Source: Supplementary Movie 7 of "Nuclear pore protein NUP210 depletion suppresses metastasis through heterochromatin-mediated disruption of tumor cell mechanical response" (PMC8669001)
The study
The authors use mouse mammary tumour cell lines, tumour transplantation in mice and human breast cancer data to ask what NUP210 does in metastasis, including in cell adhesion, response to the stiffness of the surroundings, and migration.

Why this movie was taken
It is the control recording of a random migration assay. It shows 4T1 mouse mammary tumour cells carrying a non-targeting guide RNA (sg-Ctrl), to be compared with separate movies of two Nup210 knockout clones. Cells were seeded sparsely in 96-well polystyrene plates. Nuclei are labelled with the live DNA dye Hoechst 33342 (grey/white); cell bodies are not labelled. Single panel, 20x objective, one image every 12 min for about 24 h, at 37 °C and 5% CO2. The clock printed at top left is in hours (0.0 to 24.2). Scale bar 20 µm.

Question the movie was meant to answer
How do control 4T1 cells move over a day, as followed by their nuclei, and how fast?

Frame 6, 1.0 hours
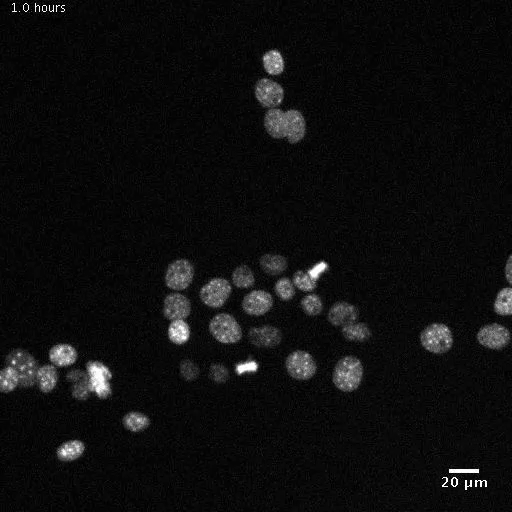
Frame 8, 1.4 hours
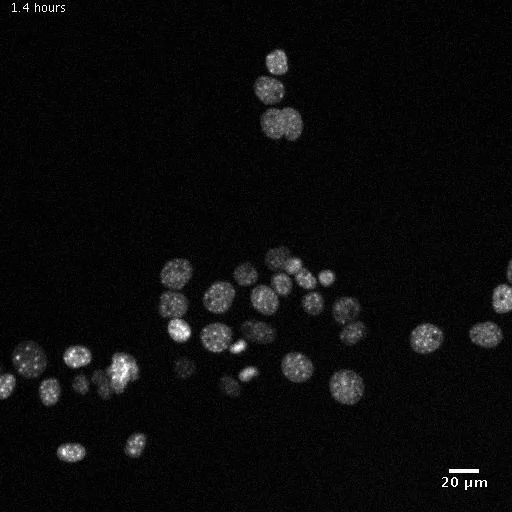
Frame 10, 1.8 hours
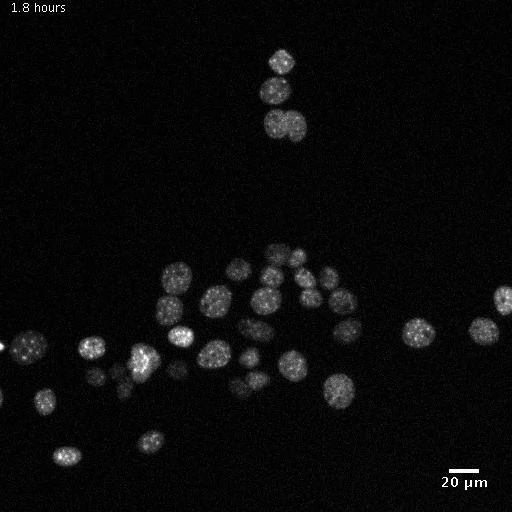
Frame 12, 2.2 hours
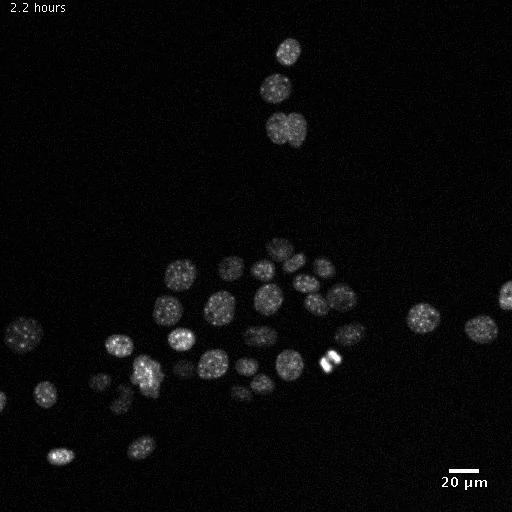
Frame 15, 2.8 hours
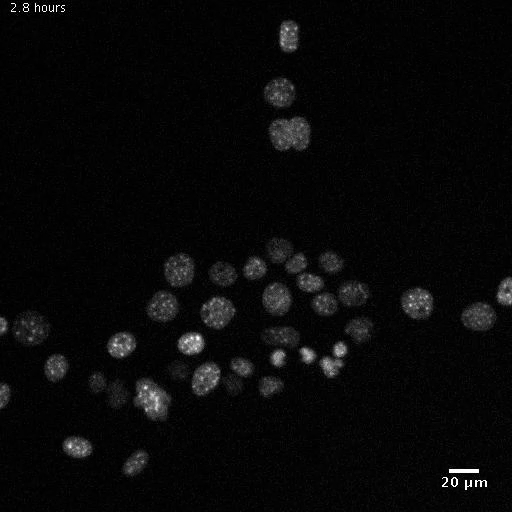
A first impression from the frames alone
Mitotic entry often carries edge cells inward, and the shift begins after chromatin has already homogenised. Frames: several edge nuclei first lose chromocentre contrast in place, then appear as plates or sister sets 15-46 µm nearer the island within about 24-36 min. The clearest is the far-right large nucleus, evenly textured and still far out at 9.6 h, in anaphase at the island edge by 10.2 h. The upper-left and left-edge cells (9.6-10.2 h and 12.8-13.4 h) follow the same order. Established: mitotic cells round up and can keep retraction fibres and junctions. Inference: remaining cell-cell attachments outpull substrate adhesions when these are dismantled, so mitosis acts as an inward, cohesion-driven step and inflates nuclear migration speed. Counter-cases exist (fourth division, late lower cell), which may report how strongly each cell is attached to neighbours.

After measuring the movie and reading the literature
Dividing edge cells snap inward toward their island
When a cancer cell at the exposed rim of a small island starts to divide, its chromosomes usually jump toward the neighbouring cells within about half an hour (8 of 11 such divisions in one movie, beyond what non-dividing rim cells do), and the daughters mostly stay there.

Rim cells of these 4T1 islands usually do not divide where they stood. Why cannot be settled here: membranes, junctions and adhesions are unlabelled and nothing was perturbed. What follows is displacement, with cause inferred.

I tracked all nuclei in the control movie and checked 28 divisions by eye, measuring the path from last interphase frame to anaphase, minus local flow, along the direction to the six nearest nuclei. All 11 divisions with strongly one-sided neighbours went inward, mean 20.8 µm. Eight of 11 exceeded the 99th percentile of interphase rim windows of equal duration; other reasonable definitions gave 7 or 8 of 11. By cell, 2 of 59 interphase rim tracks ever made an 18 µm inward move in 36 minutes, against 7 of 11 dividing cells. Intermediate and interior dividing cells averaged 5.5 and 2.6 µm.

Not all agree. Two rim cells barely moved, three went partly sideways, and three had already shifted 7-20 µm inward beforehand, although the group median was 0.3 µm.

The jump coincides with condensation: median steps of 2-4 µm, then 11 µm in the next 12 minutes. That chromatin is already even beforehand is clear in the far-right cell but weak on average, so this part is only partly confirmed.

The step lasts. Nine rim divisions could be followed for two hours; all seven that had moved more than 10 µm kept at least 87% of it. One cell lost from follow-up had slipped halfway back by 72 minutes.

The knockout movies repeat it thinly: four rim divisions, all inward, two beyond the interphase 99th percentile. KO-N13 shows no dependence on rim position. Nothing can be said about Nup210.

The likeliest cause is ordinary mitotic rounding with lopsided anchorage: substrate adhesions dissolve, the cortex contracts, and the cell gathers on its attached side. The nearest paper I opened found that mitotic HeLa cells hold matrix less and neighbours more; a review notes that rounding cells may pull on neighbours. Against a cohesion reading, metaphase-blocked MCF-7 cells aggregate loosely, and retraction toward a trailing substrate attachment would look identical.

The claim that mitosis inflates migration speed fails: 13.99 versus 13.82 µm/h without mitotic windows.

The source paper cites these movies only for Fig. 7f, pooled tracks and speeds; its supplementary legends contain no migration figure. What remains new is the direction, size and persistence of the step, in rim cells of one 4T1 movie. Membrane, E-cadherin and paxillin imaging would identify the anchor.

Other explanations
1. Recentring only: chromatin moves to the centre of a rounding elongated cell, with no neighbour pull. For: cell bodies unlabelled; could give 10-20 µm. Against: 5 of 11 shifts are 25 µm or more, above a nuclear diameter (about 16 µm), and daughters stay inward in 7/7. As sole cause 0.25; probably contributes.
2. Retraction toward a trailing tail or the last substrate adhesion, lying on the island side in a cell that had crawled out. For: same direction; edge dependence absent in KO-N13. Not separable here. 0.35, overlapping with 1.
3. Active crawling before division. For: 3/11 moved 7-20 µm inward in the preceding 36 min (one of these is the start of its own jump). Against: the other 8 did not. 0.05.
4. Island contraction or stage drift. Against: local flow subtracted; matched interphase cells do not move. 0.02.
5. Mis-tracking. Against: strips inspected; far-right and top cells are isolated. 0.02.
6. Selection of striking cases. Against: all 28 non-border divisions I found were scored; some may be missed. 0.02.

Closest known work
Nearest opened: PMC10104879, mitotic HeLa cells weaken matrix adhesion and strengthen adhesion to neighbours by force spectroscopy. Same: the proposed force balance. Differs: no displacement of edge cells in the passages read.
PMC7423972 (review, opened): adhesion loss and retraction fibres at rounding; in a flat stretched epithelium rounding cells may pull on neighbours. No inward step of rim cells in the passages read.
PMC7614879 (opened): control daughters normally respread into the mother's shape; Ras-activated daughters escape the footprint. Same: loss of positional memory. Differs: not directed toward neighbours.
PMC7847029 (opened): metaphase-blocked MCF-7 cells aggregate loosely; speaks against assuming stronger cohesion in mitosis.
Abstract only: PMC9106588, PMC6122981, PMC4910015.
Left as new: the direction, size and 2-h persistence of the step in rim cells of one 4T1 movie. Seven-plus searches found no such measurement, but they cover titles and abstracts of open papers only.

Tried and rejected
Speed inflation by mitosis: negligible (2.5% of path). General prior loss of chromocentres: only a weak average fall. Knockout versus control size: dropped, 4 edge divisions, saturated nuclei, different island shapes. Drift, crawling, selection: tested, not sufficient. First sibling-tracking script failed and was replaced; in a check one cell (e17, edge score 0.46) picked up neighbours instead of daughters and is now excluded, which replaces the persistence median I first derived. Nine of 11 above p99 was lowered to 8 of 11 after duration-matching. Divisions with the mother off-screen not scored.

